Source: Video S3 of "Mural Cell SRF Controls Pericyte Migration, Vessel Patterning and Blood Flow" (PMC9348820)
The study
The authors delete the transcription factor SRF in mouse mural cells (pericytes and vascular smooth muscle cells), study the retinal vessels, and use cultured cells to test how the growth factor PDGFB relates to SRF and its MRTF cofactors.

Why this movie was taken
It is a live-cell test in a 3T3 mouse fibroblast line stably expressing MRTFA tagged with GFP, with no SRF deletion. Green shows where the MRTFA-GFP protein is; there is no separate nuclear or membrane marker. Cells were starved overnight, which the authors did to place MRTFA-GFP mainly in the cytoplasm at the start, then imaged by confocal time-lapse. PDGFB was added after 15 min of imaging; the label "+PDGFB" appears in the frames. Single panel, 88 frames. The frame interval and total duration are not given in the text available, and no clock or scale bar is seen in the two frames checked. The last frame is almost black apart from the label, for a reason not stated.

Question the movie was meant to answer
Does the distribution of MRTFA-GFP within the cells change after PDGFB is added, and if so, how and when?

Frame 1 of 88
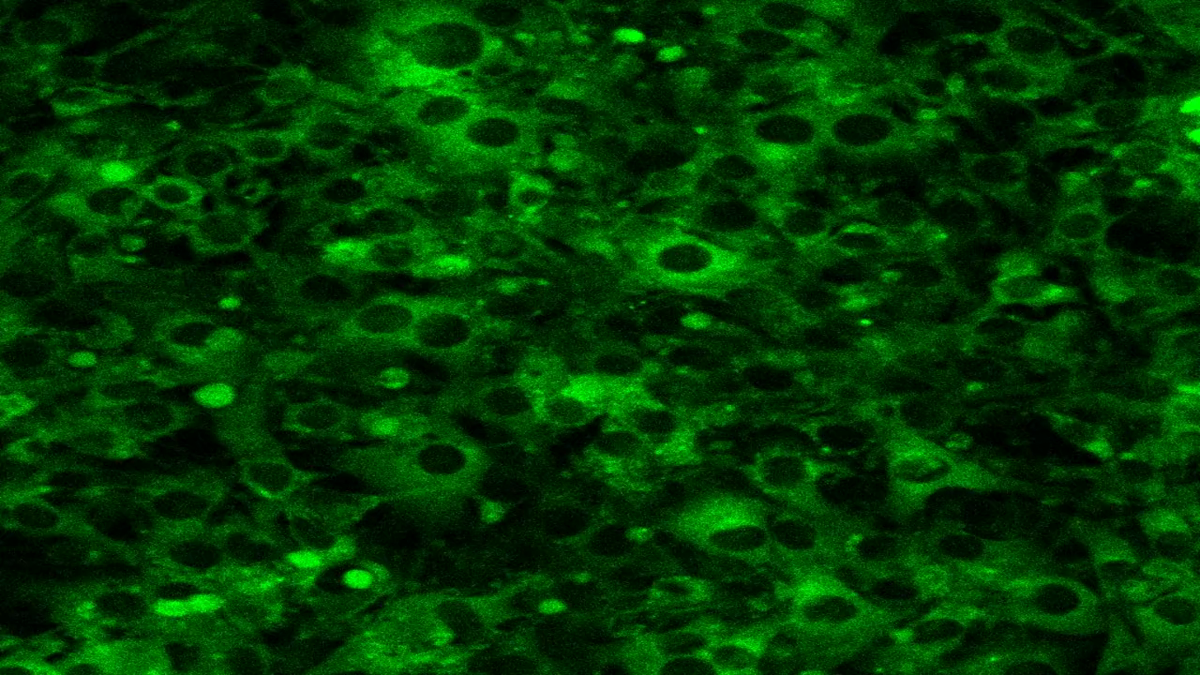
These 3T3 fibroblasts form a crowded, near-confluent layer and are holding MRTFA, the actin-sensing cofactor of SRF, in their cytoplasm. The MRTFA-GFP signal fills the cell bodies and stops at smooth oval voids, which are almost certainly nuclei despite the lack of a nuclear marker; the cell with a strong perinuclear signal near the centre shows this most clearly.

From other work, MRTFA binds monomeric G-actin through its RPEL motifs, which masks its import signal and favours nuclear export, so in resting cells it shuttles but sits mostly outside the nucleus. When Rho signalling drives actin into filaments, the G-actin pool falls, and freed MRTFA accumulates in the nucleus and activates SRF targets such as cytoskeletal and contractile genes. The experiment asks whether PDGFB, presumably through PDGF receptors on these cells, can trigger that switch.

No "+PDGFB" label is present yet, so this is the starved baseline, and nuclear exclusion across nearly all readable cells fits low Rho-actin signalling. Cytoplasmic level varies widely between neighbours, probably from unequal transgene expression and cell thickness in the optical section, so each nucleus is best judged against its own cytoplasm. A few compact, uniformly bright bodies are probably rounded or dying cells, and should not be read as MRTFA-filled nuclei.

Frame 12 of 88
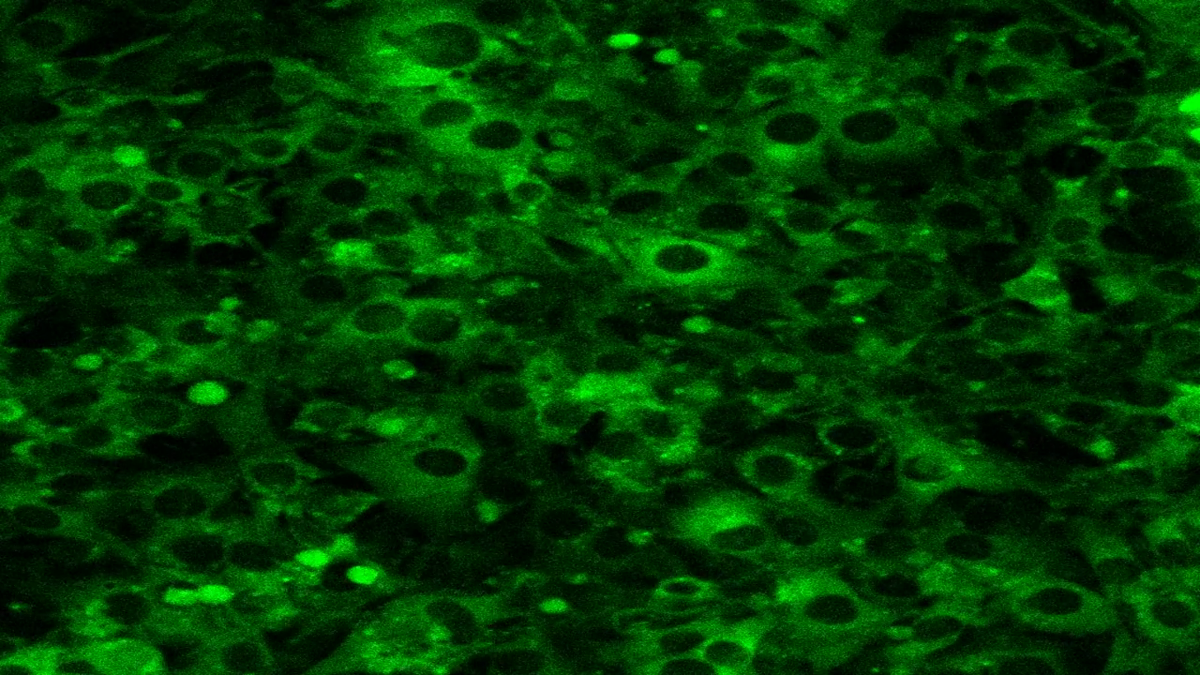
The fibroblasts keep MRTFA out of their nuclei throughout this stretch. No "+PDGFB" label has appeared, so this still looks like the starved baseline. The strongly expressing central cell, the paired cells near the upper edge and most readable neighbours keep dark nuclei inside brighter cytoplasm, with no steady filling. Imaging alone is therefore not visibly driving MRTFA inward, which makes this a useful control for what follows.

The layer itself is not static. Cells shift slightly and change outline, and in the left part of the layer one small cell gradually loses its bright perinuclear rim while its nucleus stays dark, probably through spreading or a change in its height in the optical section. Such movement needs actin turnover, but local assembly and disassembly can balance, presumably leaving enough G-actin to hold MRTFA in the cytoplasm. Nearby, a bright lobe against one dark nucleus changes shape over several frames; it is more likely overlapping cell material than nuclear import, because it never fills the nucleus evenly.

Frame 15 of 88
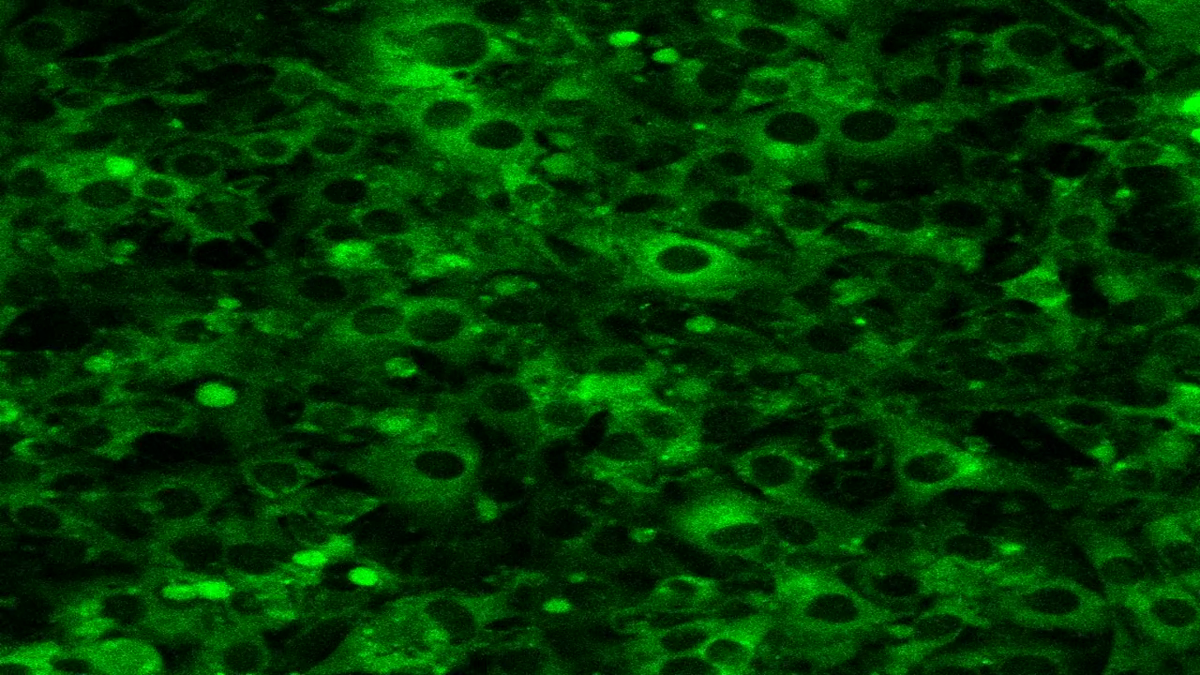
The fibroblasts still hold MRTFA in their cytoplasm, and with no "+PDGFB" label yet, this continues the starved baseline. The strongly expressing central cell, the paired cells near the upper edge and most readable neighbours keep dark nuclei, so there is still no sign of a layer-wide fall in G-actin.

The clearest change is in one cell to the lower right of the central cell. A band of MRTFA-GFP lay across part of its nucleus, then receded over the next two frames to expose a complete dark oval, while the cytoplasm beside it brightened. Because the signal covered only part of the nucleus, this is probably cytoplasm or an overlapping cell moving out of the optical section, or the nucleus moving into it. Nuclear export should dim the whole nucleus more evenly.

Some compact bright bodies shift while nearby nuclei stay put, which fits loosely attached, rounded or dying cells.

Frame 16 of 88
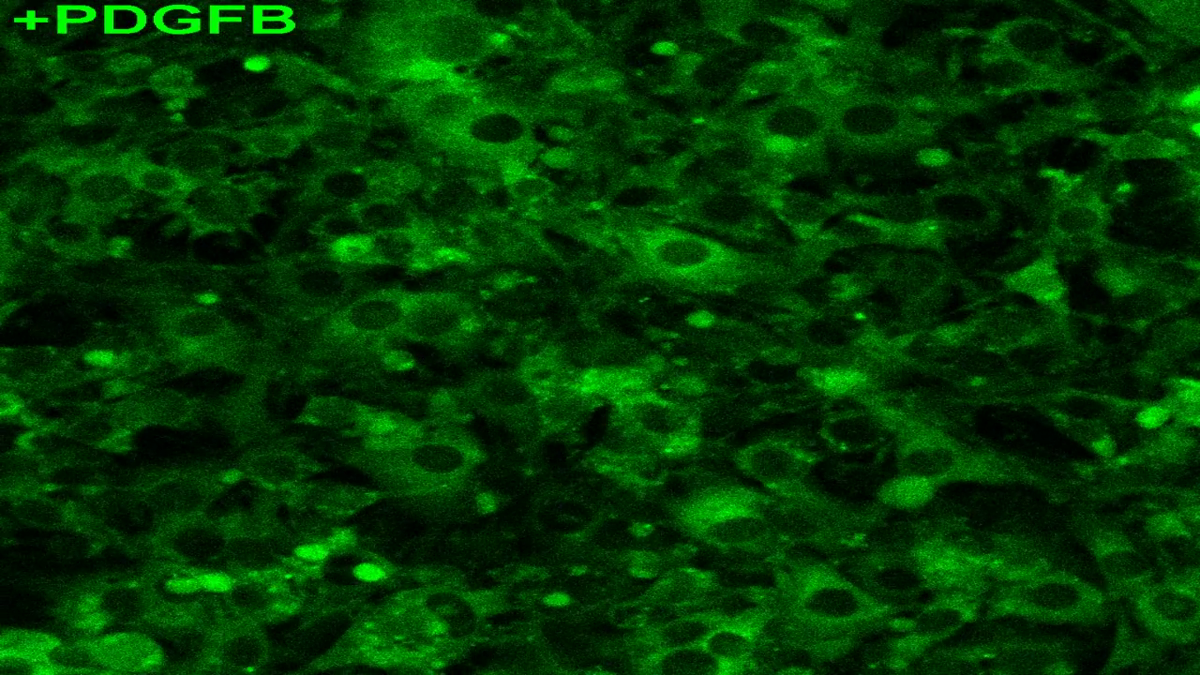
PDGFB has now reached the fibroblasts, and the contrast between cytoplasm and nucleus drops in many cells, though this single step cannot yet be called MRTFA import. In the strongly expressing central cell, the nucleus is less dark and its bright perinuclear rim dims. In the cell to its lower right, which had a sharp dark nucleus, the nucleus is now only slightly darker than the cytoplasm. That is the direction expected if PDGF receptor signalling promotes actin assembly and frees MRTFA from G-actin.

However, large compact bodies have vanished from some places and appeared in others, and several nuclei have blurred or gone from view. Adding the ligand probably stirred loose cells and shifted the focal plane, which would mix cytoplasmic signal into the nuclei. Most readable nuclei, including the upper pair, remain darker than their cytoplasm, so MRTFA is still mainly cytoplasmic. True import should keep building in nuclei that stay in focus.

With PDGFB added at 15 min, the label's arrival suggests roughly one frame per minute.

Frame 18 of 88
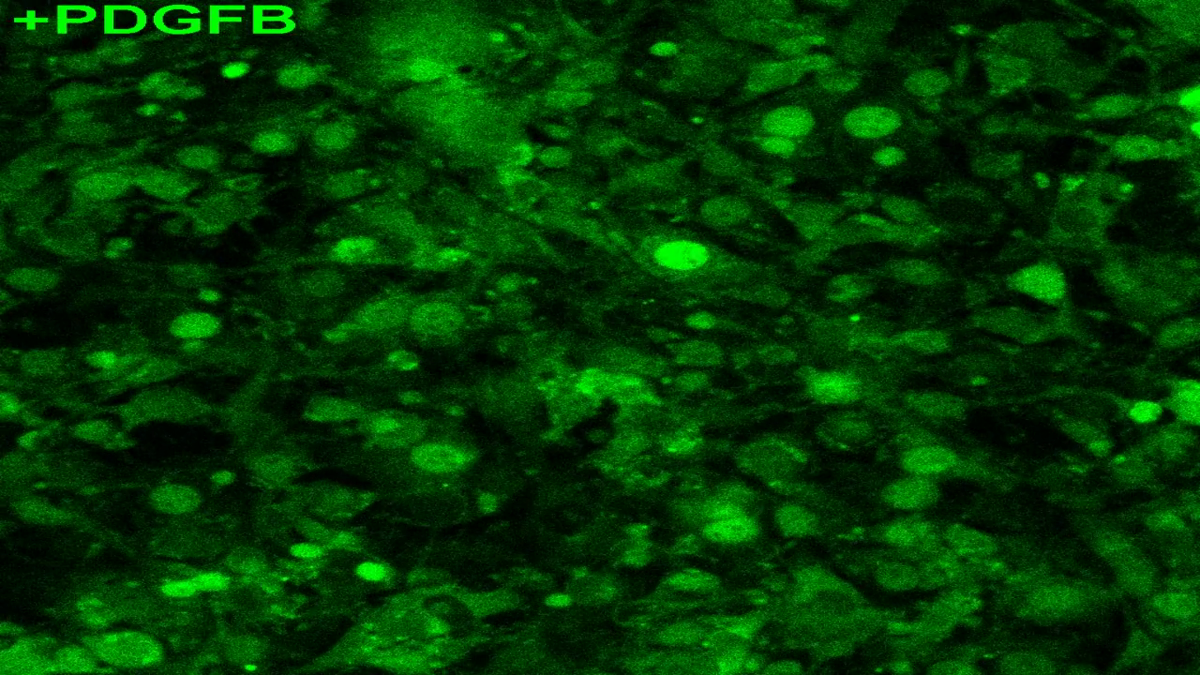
The fibroblasts now move MRTFA from cytoplasm into nucleus across most of the layer, the sustained filling that the first step after PDGFB could not establish. In the strongly expressing central cell and the upper pair, the nuclei first rise to about the cytoplasmic level, then become bright, sharp-edged ovals while the surrounding cytoplasm dims. Of 31 nuclei followed, none exceeded its cytoplasm at frame 16, 22 did at frame 17 and 28 do now. That reciprocal change in the same cells shows redistribution; new synthesis would be too slow, and a focus shift would not reverse the contrast so consistently. The fading contrast at frame 16 may therefore have been early import, not only disturbance.

PDGF receptor signalling probably drives actin assembly, depleting G-actin so that freed MRTFA is imported faster and exported less; actin itself is not seen here. Which GTPase acts is open: serum works through Rho and mDia1 in NIH3T3 cells (PMC4963197), but PDGF lowers RhoA and raises Rac1 in REF52 fibroblasts (PMC4766498). At roughly one frame per minute, nuclei pass from depleted to enriched in about two minutes. The switch is not uniform: a cell toward the lower right still had a dark nucleus one frame ago and is now only near even, so cells probably differ in receptor signalling or actin response.

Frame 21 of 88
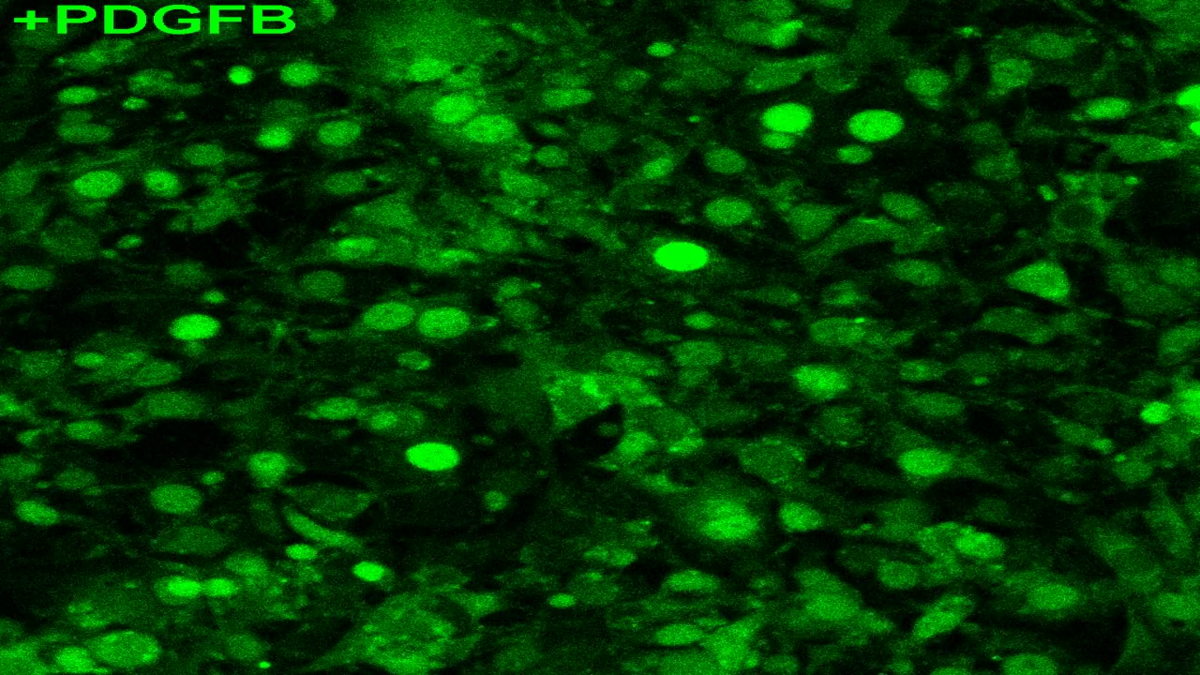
The fibroblasts continue to concentrate MRTFA in their nuclei, and the switch now reaches cells that lagged at frame 18. Left of centre, adjacent cells that were nearly even resolve into paired bright nuclei. The cell below them empties its cytoplasmic halo as its nucleus becomes a bright, sharp oval. Near the upper edge, two nuclei emerge from what had been a diffuse cytoplasmic glow. Some of this sharpening may be focus recovering after the addition, but the cytoplasm dims in many of the same cells, which supports real transfer.

Most of the gain comes by frame 20, with little further change at frame 21. Import and export are probably approaching a new balance, with less G-actin available to retain MRTFA outside, although the central nucleus looks saturated and could hide further gain. The response is still incomplete: a cell near the right edge keeps a dark nucleus inside its cytoplasmic rim, and a few others stay nearly even, consistent with cell-to-cell differences in the signalling threshold.

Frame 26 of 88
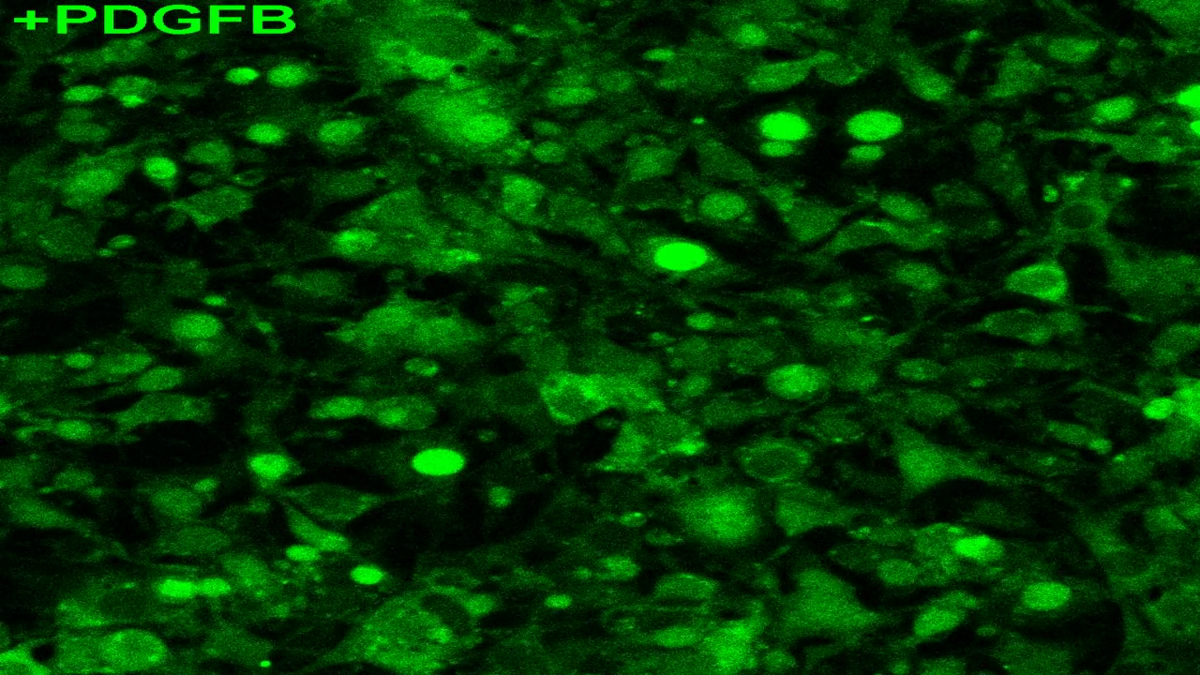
The fibroblasts begin to return MRTFA to the cytoplasm, so the plateau suggested at frame 21 now looks more like a brief peak than a lasting balance. In the adjacent pair left of centre, the sharp nuclei dim from about frame 23 as the surrounding cytoplasm fills, and the nuclear level falls from about three times the cytoplasmic level to about 1.6 times by frame 26. A cell toward the lower right likewise loses its distinct nucleus into an almost evenly filled, angular cell body. Blurring suggests that focus or cell height contributes in places, but the reciprocal change favours net export.

Reversal is uneven: the central cell regains a faint cytoplasmic halo around a still saturated nucleus, and the upper pair stays strongly nuclear. Probably the pulse of actin assembly is fading, so G-actin recovers, rebinds MRTFA and restores export. ERK, which PDGF activates, could act either way in other work: phosphorylation at some MRTFA sites promotes export, while phosphorylation of S98 blocks G-actin binding and promotes import (PMC4963197). None of these is measured here.

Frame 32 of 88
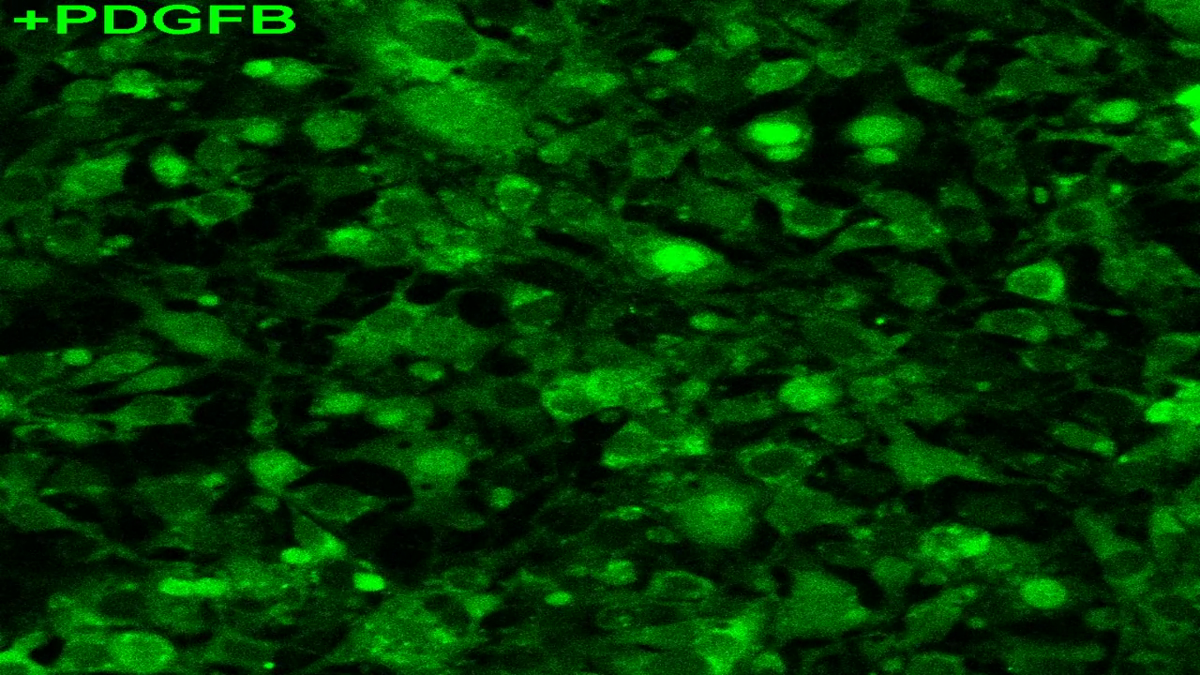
The fibroblasts keep exporting MRTFA, and the reversal now reaches cells that were still strongly nuclear at frame 26. In the cell below and left of the central cell, a saturated nucleus dims steadily from about frame 27 while its cytoplasm fills, leaving about a twofold nuclear excess by frame 32. The central cell follows more slowly: its halo thickens and its nuclear edge softens. In the upper pair, the right nucleus dims clearly over the last few frames and the left one less. Bleaching would not brighten the cytoplasm, so this is probably net export.

Several dimmer cells have gone further, with nuclei even with or again darker than their cytoplasm. Brighter nuclei may only seem to lag, because saturation hides their early loss.

Most of the entry was complete about four frames after the label appeared, whereas exit is already spread over ten frames and unfinished. This fits a brief pulse of actin assembly, after which G-actin probably recovers gradually and at different times in each cell, even though PDGFB has presumably not been washed out.

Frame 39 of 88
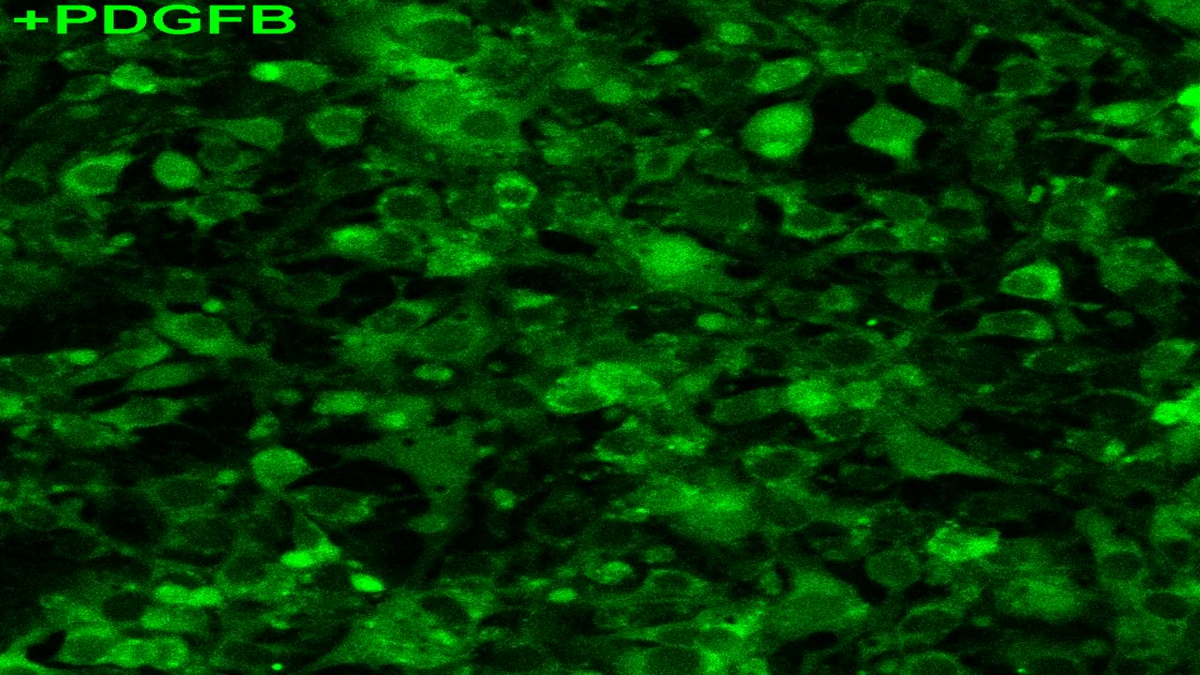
The fibroblasts bring most of the remaining nuclear MRTFA back to the cytoplasm, including in the brightest cells. The central cell's nucleus drops out of saturation around frame 35 and by frame 39 grades into a filled cytoplasm, still roughly one and a half times brighter than its immediate surroundings. In the upper pair, the right cell evens out by about frame 37, revealing an angular cell body, while the left keeps a modest nuclear excess. The cell below and left of the central cell also becomes nearly even.

Other cells pass beyond equality: a large cell near the upper edge, diffusely filled at frame 32, now shows a dark nucleus, as do several cells to its left. Mere mixing would stop at even levels, so this favours active export plus renewed retention by G-actin, though focus may sharpen some outlines. Across the layer, exit now spans over fifteen frames. PDGF receptor desensitisation or internalisation could explain the fading signal, but neither is visible here.

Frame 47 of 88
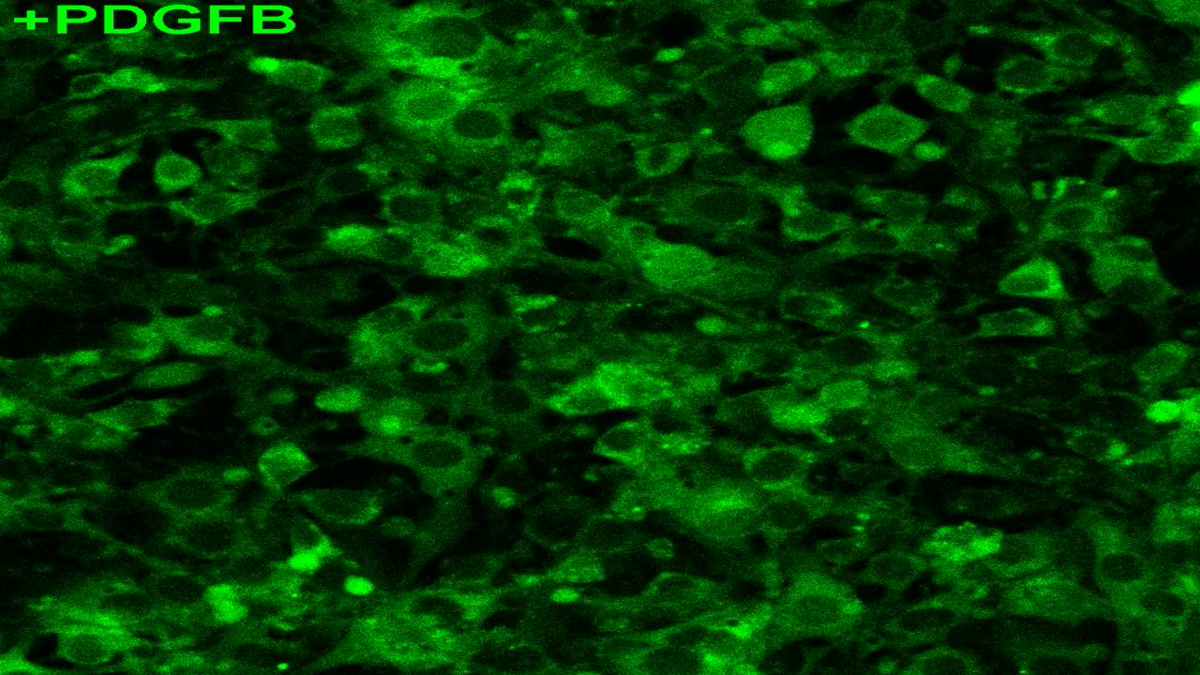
The fibroblasts are restoring nuclear exclusion of MRTFA, now including cells that were only even at frame 39. A broad, spread cell in the lower left was uniformly filled; a faint oval appears in it at about frame 42 and deepens into a clear dark nucleus by frame 47. In the upper pair, the right cell now has a nucleus darker than its rim, while the left has lost its nuclear excess. The central cell is near even, so the brightest cells still trail.

A compact cell in the lower left, almost uniformly bright before, also develops a dimmer interior. Before PDGFB this was a ring of cytoplasm around a dark nucleus, and it then filled its nucleus, so it has gone through the whole cycle. Its body now looks smaller and rounder than at the start, probably because it has drawn in or changed height.

Focus may sharpen some nuclei, but the steady deepening across separate cells favours export with renewed G-actin retention. At roughly one frame per minute, the layer is approaching its starved pattern about half an hour after PDGFB, with no second wave of import visible.

